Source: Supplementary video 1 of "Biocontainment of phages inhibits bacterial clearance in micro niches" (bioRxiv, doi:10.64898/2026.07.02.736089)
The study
The authors engineered a T7 phage lacking the capsid gene gp10AB (T7Δcapsid), designed to make progeny only in E. coli that supply gp10AB from a plasmid. They compare its action on hosts with and without that plasmid, in mixed culture and in microfluidic chambers.

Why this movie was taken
It tests the phage on bacteria in ring-shaped (toroidal) chambers, channel about 6 µm wide and 1 µm high, connected to a larger flow channel that brings medium and phage and washes away excess cells. Nine panels (3 × 3) each show a pair of neighbouring chambers. Green: sfGFP strain TB204 with the capsid plasmid. Magenta: mCherry strain TB205 with an empty control plasmid. Grey: phase contrast. Medium is first phage-free, then carries T7Δcapsid, then wild-type T7 (each phage 4.8 × 10^6 PFU/mL); a small label at the top right of the first panel reads 'T7 WT' in the last frame. Images every 5 min; printed clock 0.0 to 34.2 hr. Scale bar 10 µm. The moulded letters and symbols are not explained in the paper.

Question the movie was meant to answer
How does the occupancy of each chamber by each strain change over time under the different phage conditions?

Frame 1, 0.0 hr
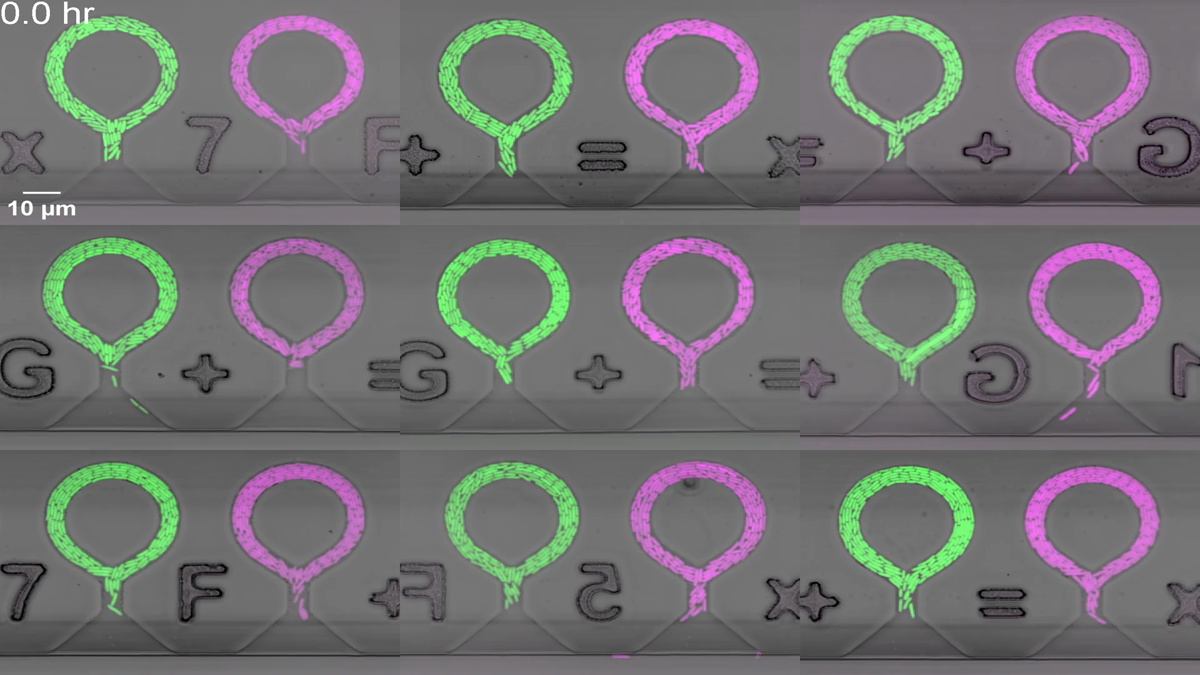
Each ring holds a dense, living E. coli population: one chamber of every pair carries the sfGFP strain, whose plasmid supplies the T7 capsid gene gp10AB, and its neighbour carries the mCherry strain with an empty plasmid. The 1 µm ceiling keeps the rods to about a single layer, so growth has only one outlet, the neck. Nutrients probably reach the cells mainly by diffusion from the flow channel, and phage must enter by the same route.

All 18 chambers are now full of a single strain. Rods lie end to end in several aligned files, as expected when dividing cells push one another along a narrow channel, and cells spill into the necks, with a few already free near the flow channel. This fits populations in which growth is balanced by outflow, though one frame cannot show growth rate. No chamber shows the gaps that lysis would leave, consistent with the phage-free phase.

The experiment asks what happens when T7Δcapsid arrives. From T7 biology, it should be able to inject DNA and kill either host, but only capsid-supplying cells should release progeny to infect neighbours. Spread through a ring should therefore depend on the plasmid, whereas wild-type T7 should amplify in both strains.

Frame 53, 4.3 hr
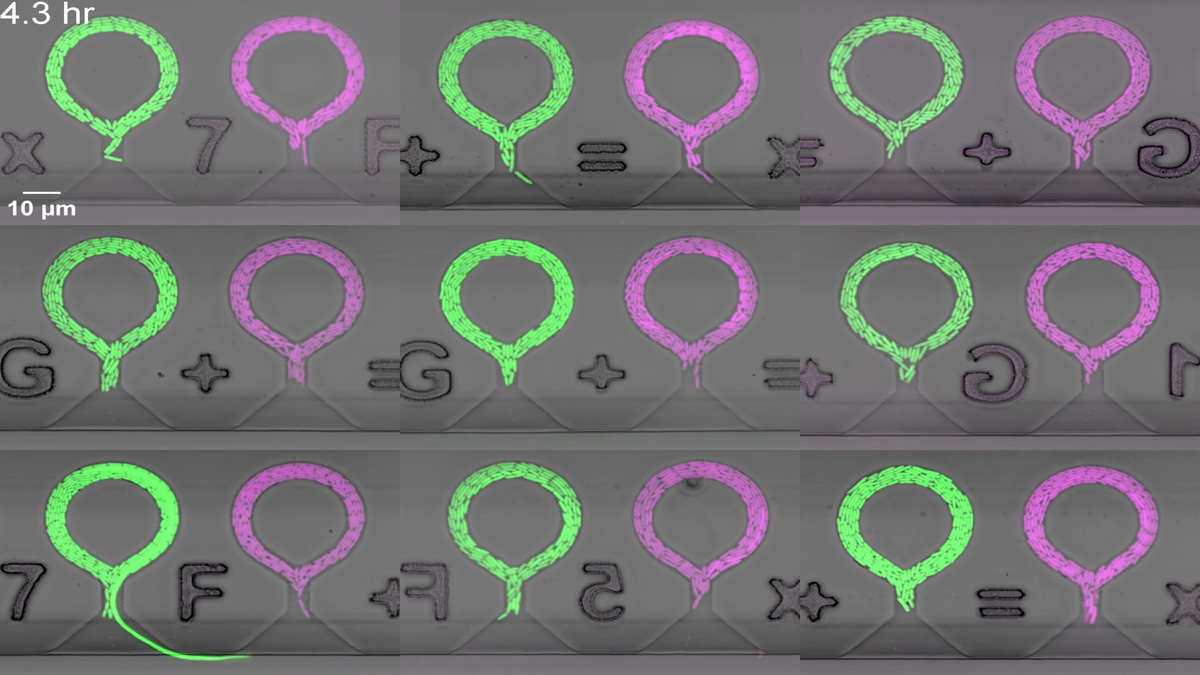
The bacteria are still growing and pushing surplus cells out through the necks. A clear sign is one sfGFP chamber that lost roughly half its cells within about 15 min, by 0.6 hr, mainly around the neck and one arm, and was nearly packed again by 1.3 hr. The survivors doubled in about 50 min, which supplies the growth evidence missing from the first frame. Another sfGFP ring thinned at 3.6 hr and also closed up. These losses were probably cells slipping out into the flow, because the remaining rods looked intact and refilled the space; sporadic lysis cannot be excluded.

In another sfGFP chamber, a cell elongated without visible septation from about 2.1 hr and by 2.9 hr trailed from the neck far into the flow channel, where it persists. Short rods still line one arm of its ring, whereas the other arm shows few cell boundaries, so the filament probably threads that side. Division has failed in one or a few cells while growth continued, perhaps through an SOS response. Both strains still occupy their chambers, with no sign of spreading infection.

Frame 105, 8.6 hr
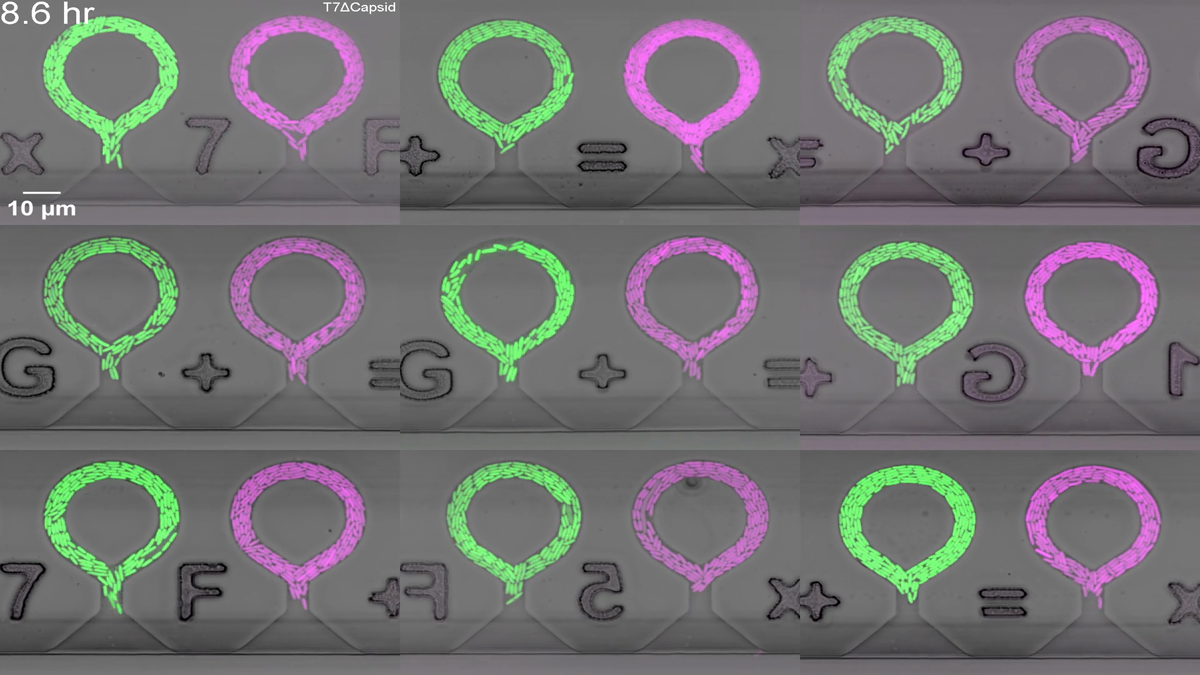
T7Δcapsid entered the medium at 6.8 hr, but neither strain shows a spreading infection: all 18 chambers are still occupied at 8.6 hr. At 4.8 × 10^6 PFU/mL, a chamber-sized volume of medium holds only about 0.003 phage, so the first productive encounter in each ring is probably a rare, chance event.

The medium change itself probably flushed cells out. Ten chambers of both strains lost at least a fifth of their cells between 6.5 and 7.6 hr, against two such losses in the previous six hours; some preceded the phage, and all refilled or began to. Gaps alone do not report lysis: an mCherry ring had already lost half its cells at 5.4 hr, starting in an arm away from the neck, and refilled.

The long sfGFP filament ruptured. Between 7.2 and 7.5 hr its sfGFP faded to background while a pale sheath stayed in place, and the rods beside it kept their signal. This came 25 to 40 min after the phage, and filamentation is linked to faster T7 spread (PMC12510666), so T7Δcapsid may have lysed it; spontaneous rupture is possible. Its ring has not collapsed.

One sfGFP ring has opened a gap opposite its neck, either early lysis or another washout.

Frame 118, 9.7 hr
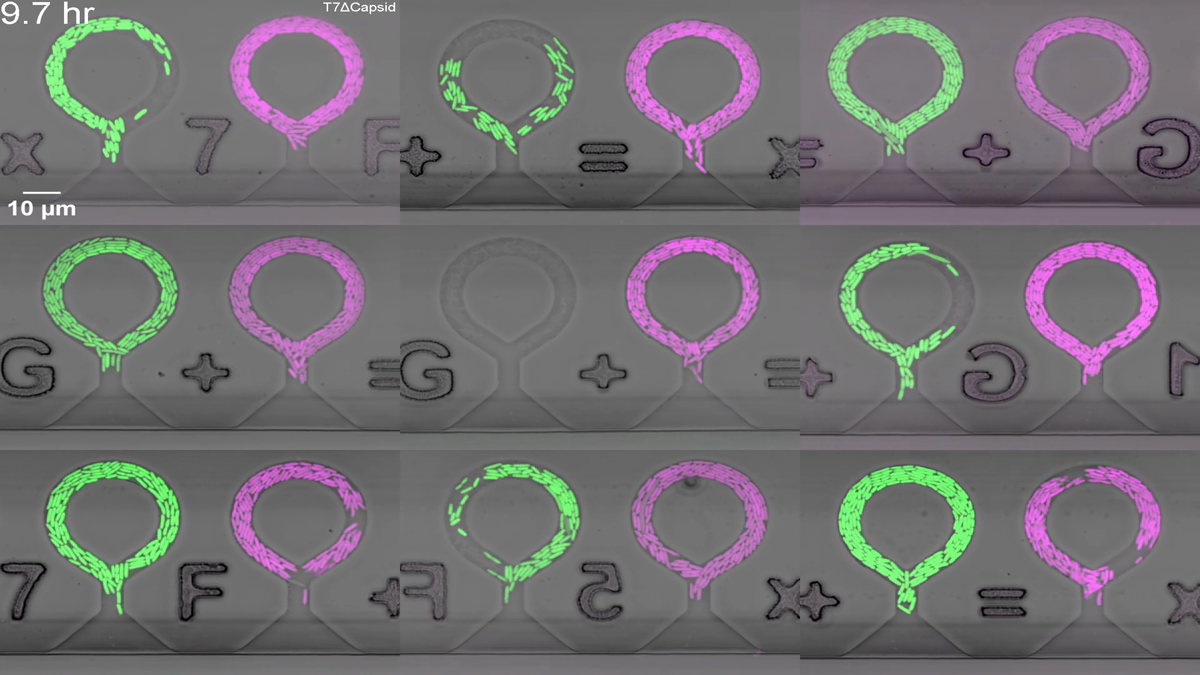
T7Δcapsid is now spreading through the capsid-supplying hosts. One sfGFP ring is empty and four more are breaking down, while no mCherry ring has cleared. The emptied ring is the one with the early gap. It held about 80% of its cells, without net refilling, from 8.6 to 9.05 hr; the opposite arm then vanished by 9.1 hr, a few isolated rods remained at 9.4 hr, and none by 9.7 hr. That pause of about 30 min suggests a first lysis whose phage infected the rest.

Deep gaps and stranded rods are not proof, since a phage-free ring emptied an arm at 5.4 hr. Here, however, open arms are not refilling, and granular residue is left in some of them, which favours lysis over washout. Plasmid-supplied gp10 probably lets each infected cell release packaged progeny. A burst of 100 to 200 (182 in a fast-growing laboratory strain, PMC8365609) into roughly 0.6 pL would saturate the neighbours. First losses spread between 8.6 and 9.7 hr fit chance seeding.

Three mCherry rings thinned from 9.3 hr; one has repacked and two still have gaps. Isolated phage killing or washout could explain this, without spread.

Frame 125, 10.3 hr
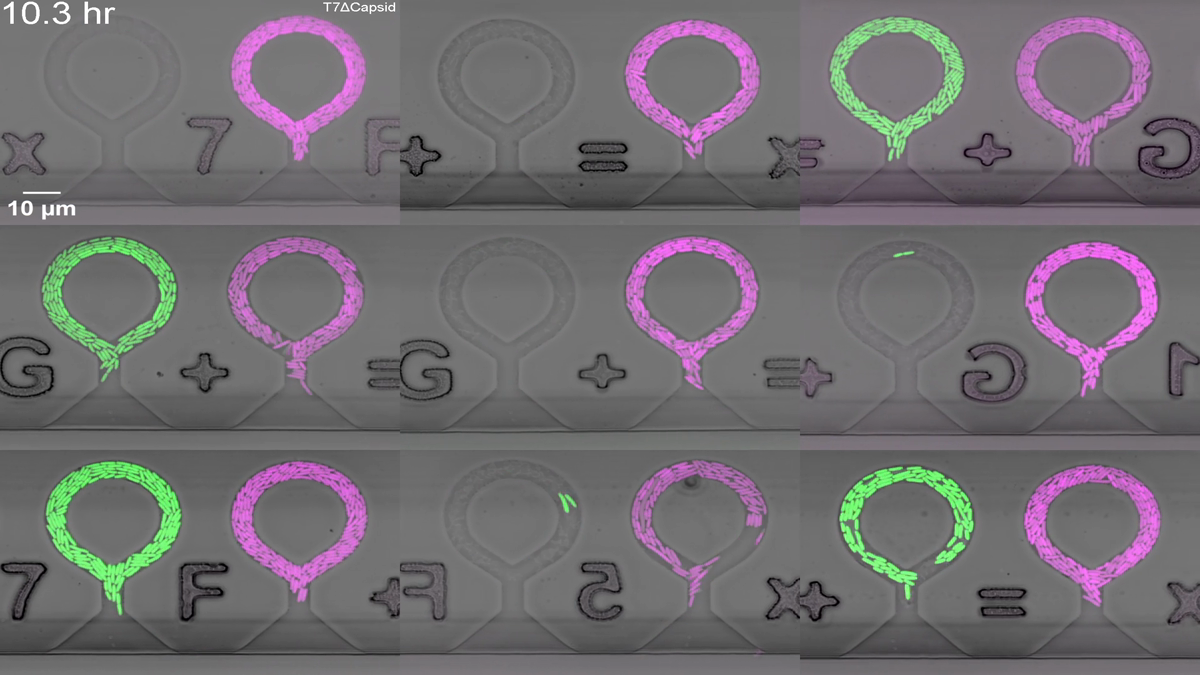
T7Δcapsid has completed its spread through the rings breaking down at 9.7 hr: three sfGFP rings are now empty and two hold only one or two rods. Most collapsed in two waves. In three of them, part of the ring emptied between 9.4 and 9.6 hr, the remaining 40 to 60% held for about 20 min, and nearly all of it then vanished within about 10 to 15 min, by 10.0 or 10.1 hr. Waves 25 to 30 min apart suggest one T7 cycle: the first cells to lyse released the phage that infected the rest. Last scattered rods disappeared one by one without moving toward the neck, which favours lysis in place, probably of cells infected late.

Chance seeding still governs timing. Three sfGFP rings remain packed; one thinned at 9.9 hr but closed within about 25 min, so its cells were still multiplying. Another sfGFP ring has had an open arm beside its neck since 10.0 hr and looks looser, possibly early infection.

All nine mCherry rings stay occupied. Both rings that were sparse at 9.7 hr repacked, and one that lost many cells at 10.1 hr is partly refilling. Any killing there has not propagated, as expected if infected cells lacking gp10AB release no infectious progeny.

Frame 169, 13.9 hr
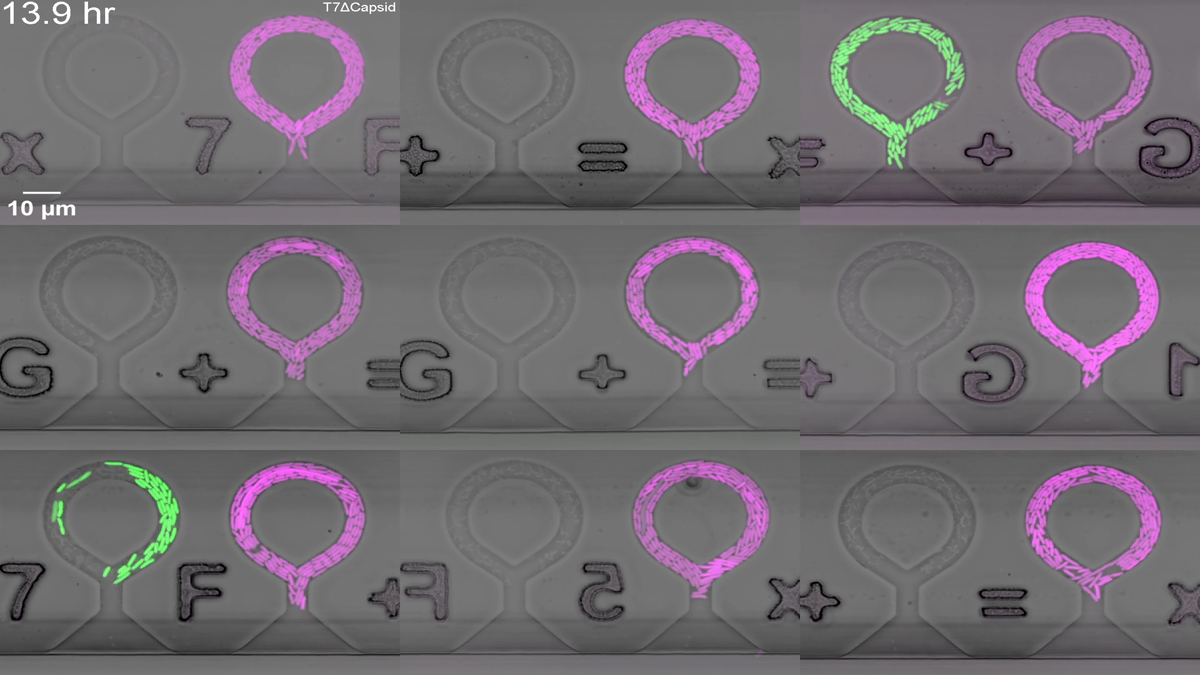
T7Δcapsid keeps spreading through the capsid-supplying strain: seven of nine sfGFP rings are now empty. The loosened ring flagged at 10.3 hr was gone by 10.6 hr, supporting early infection. Another lost cells beside the neck at 11.5 hr, then along that arm by 12.1 hr. The loss extended around the ring, leaving half an arc at 12.7 hr, one rod at 13.4 hr and none now. Faint granular residue, probably lysis debris, and this progressive loss favour neighbour-to-neighbour infection, here without the abrupt second wave seen in the earlier rings.

One remaining sfGFP ring thinned at 10.9 hr but repacked by 11.5 hr, probably after washout; it has now lost most of one arm, with residue left behind. The other lost an arm at 13.4 hr but is partly refilling and its gap was clean, so its fate is open. Late collapse suggests that these populations escaped by chance rather than resistance.

All nine mCherry rings persist. One lost about a third of its cells by 12.1 hr yet refilled by 12.7 hr, so survivors outgrew any killing or washout.

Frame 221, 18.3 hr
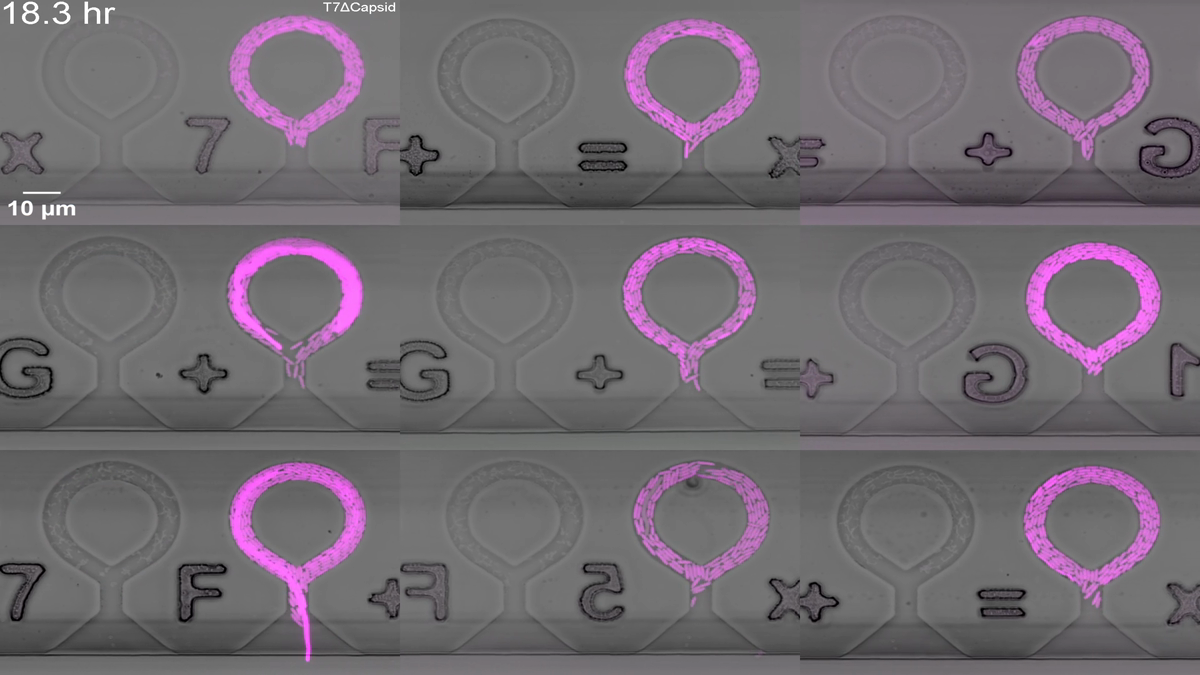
T7Δcapsid has now eliminated the capsid-supplying strain: all nine sfGFP rings are empty. The half-cleared ring was down to two rods at 14.7 hr; the last one showed a break at its middle from 15.4 hr, as if septated, but did not repopulate the ring and was gone by 16.0 hr. The ring whose fate was open had refilled completely by 14.4 hr. It then lost its neck and lower arm by 14.5 hr and nearly everything else between 14.8 and 14.9 hr, and its last rod was gone by 15.7 hr. Its earlier gap was therefore probably washout, with infection following later. No ring has regrown, giving no sign of resistant survivors.

All nine mCherry rings persist. Several opened gaps at 15.4 or 16.5 hr and then repacked, so dividing cells still replace losses from washout or isolated killing.

In one mCherry ring, a bright cell opposite the neck has grown since about 14.6 hr, buckling as it lengthened, until non-dividing cell mass occupies most of the ring, with short rods left near the outlet. A neighbouring ring trails a filament into the flow. Hours of growth without division argue against active T7 infection, which normally kills within tens of minutes; a similar sfGFP filament also predated phage. The stronger mCherry signal probably reflects wider cells or accumulated reporter.

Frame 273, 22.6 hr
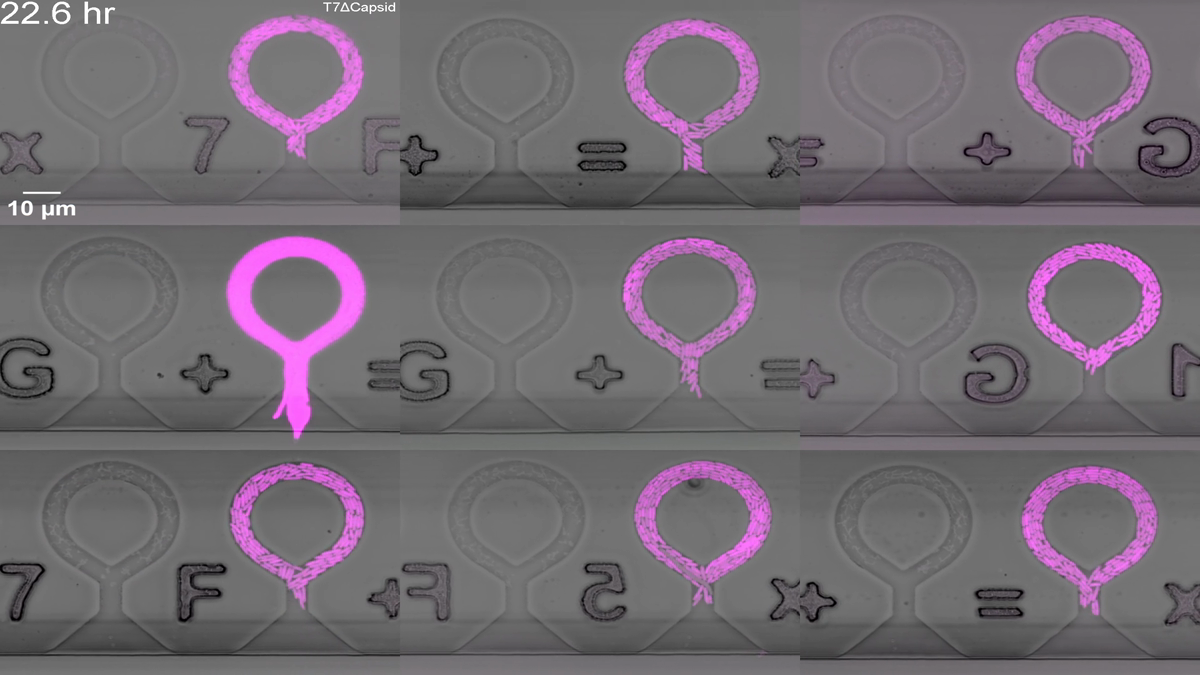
T7Δcapsid still cannot propagate in the strain without capsid: all nine mCherry rings are occupied nearly 16 hours after this phage arrived. Individual rings do lose cells. One lost about half its population by 18.8 hr and was packed by 19.7 hr; another lost much of one arm and its neck population at 20.4 hr, yet closed by 21.1 hr. Each needed roughly one doubling. A third opened one gap beside its neck at 21.1 hr and another along an arm at 21.8 hr, closing each within about 25 min. Neither kind of loss spread. The large gaps looked clean, unlike the residue left in several sfGFP arms, which favours washout over lysis, though isolated killing remains possible. The coming wild-type T7 will test whether these cells are still susceptible or have become resistant.

In the filamentous ring, non-dividing growth has taken over: the short rods were squeezed toward the outlet, few were distinguishable by 21.2 hr, and a thick bundle now fills the neck and reaches the flow. Glare from the filaments could hide rods between them. Long cells anchored around the ring probably resist expulsion better than short ones. The other ring's trailing filament was gone by 19.0 hr, leaving ordinary rods.

The sfGFP rings remain empty, with no regrowth.

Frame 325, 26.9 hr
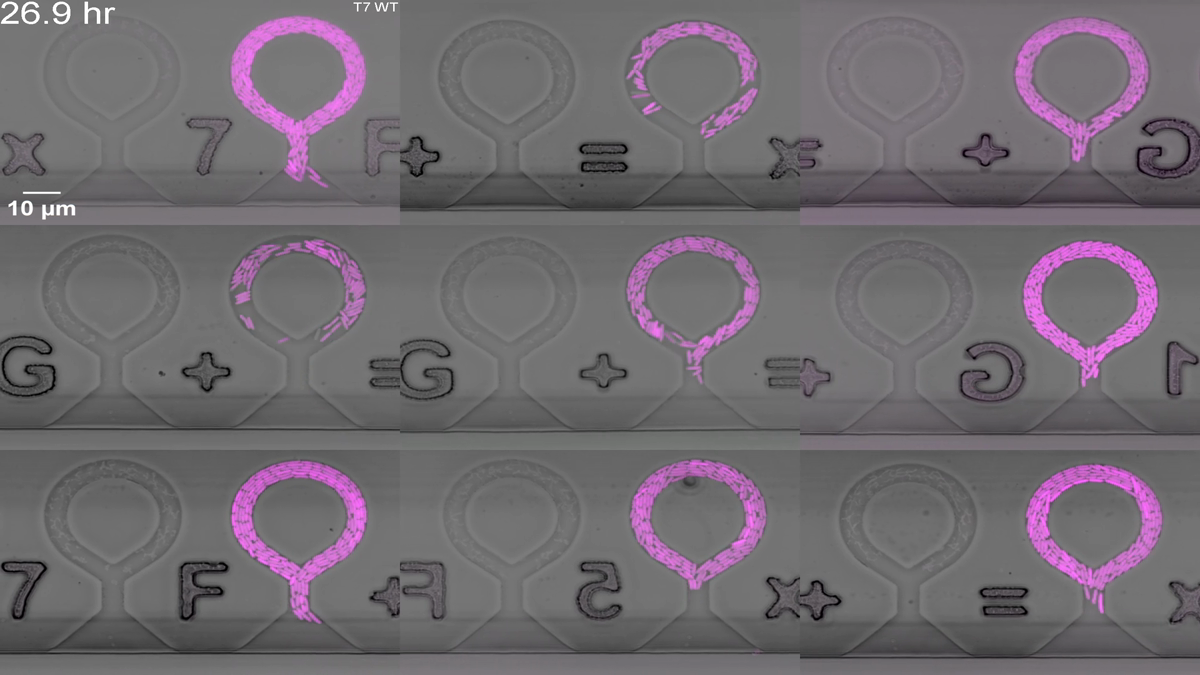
Wild-type T7 entered the medium at 26.8 hr, but no mCherry ring has yet cleared. The once-filamentous ring lost about 60% of its cells between 26.6 and 26.8 hr. That loss began before the wild-type phage arrived and was complete as it did, so it cannot be wild-type infection. Another ring fell to about 30% by 26.2 hr, with cells adrift near the flow channel, and survivors are partly refilling it.

These are the largest of a cluster. Eight of nine mCherry rings lost at least a fifth of their cells between 24.9 and 26.7 hr, compared with one or two such losses an hour before; most had repacked by now. A similar cluster surrounded the first medium change, so disturbed flow and washout probably explain both. Any killing by T7Δcapsid still did not propagate.

The filament takeover was temporary. After a bundle pushed out through the neck at 22.8 hr, short rods were visible along one arm by 22.9 hr. The last thick filament paled at 23.4 hr and was gone by 23.5 hr, leaving an empty lane between two files of rods, which scattered and repacked the ring by 24.7 hr. Short rods thus outlasted the filaments, which were flushed out or lysed.

The sfGFP rings remain empty.

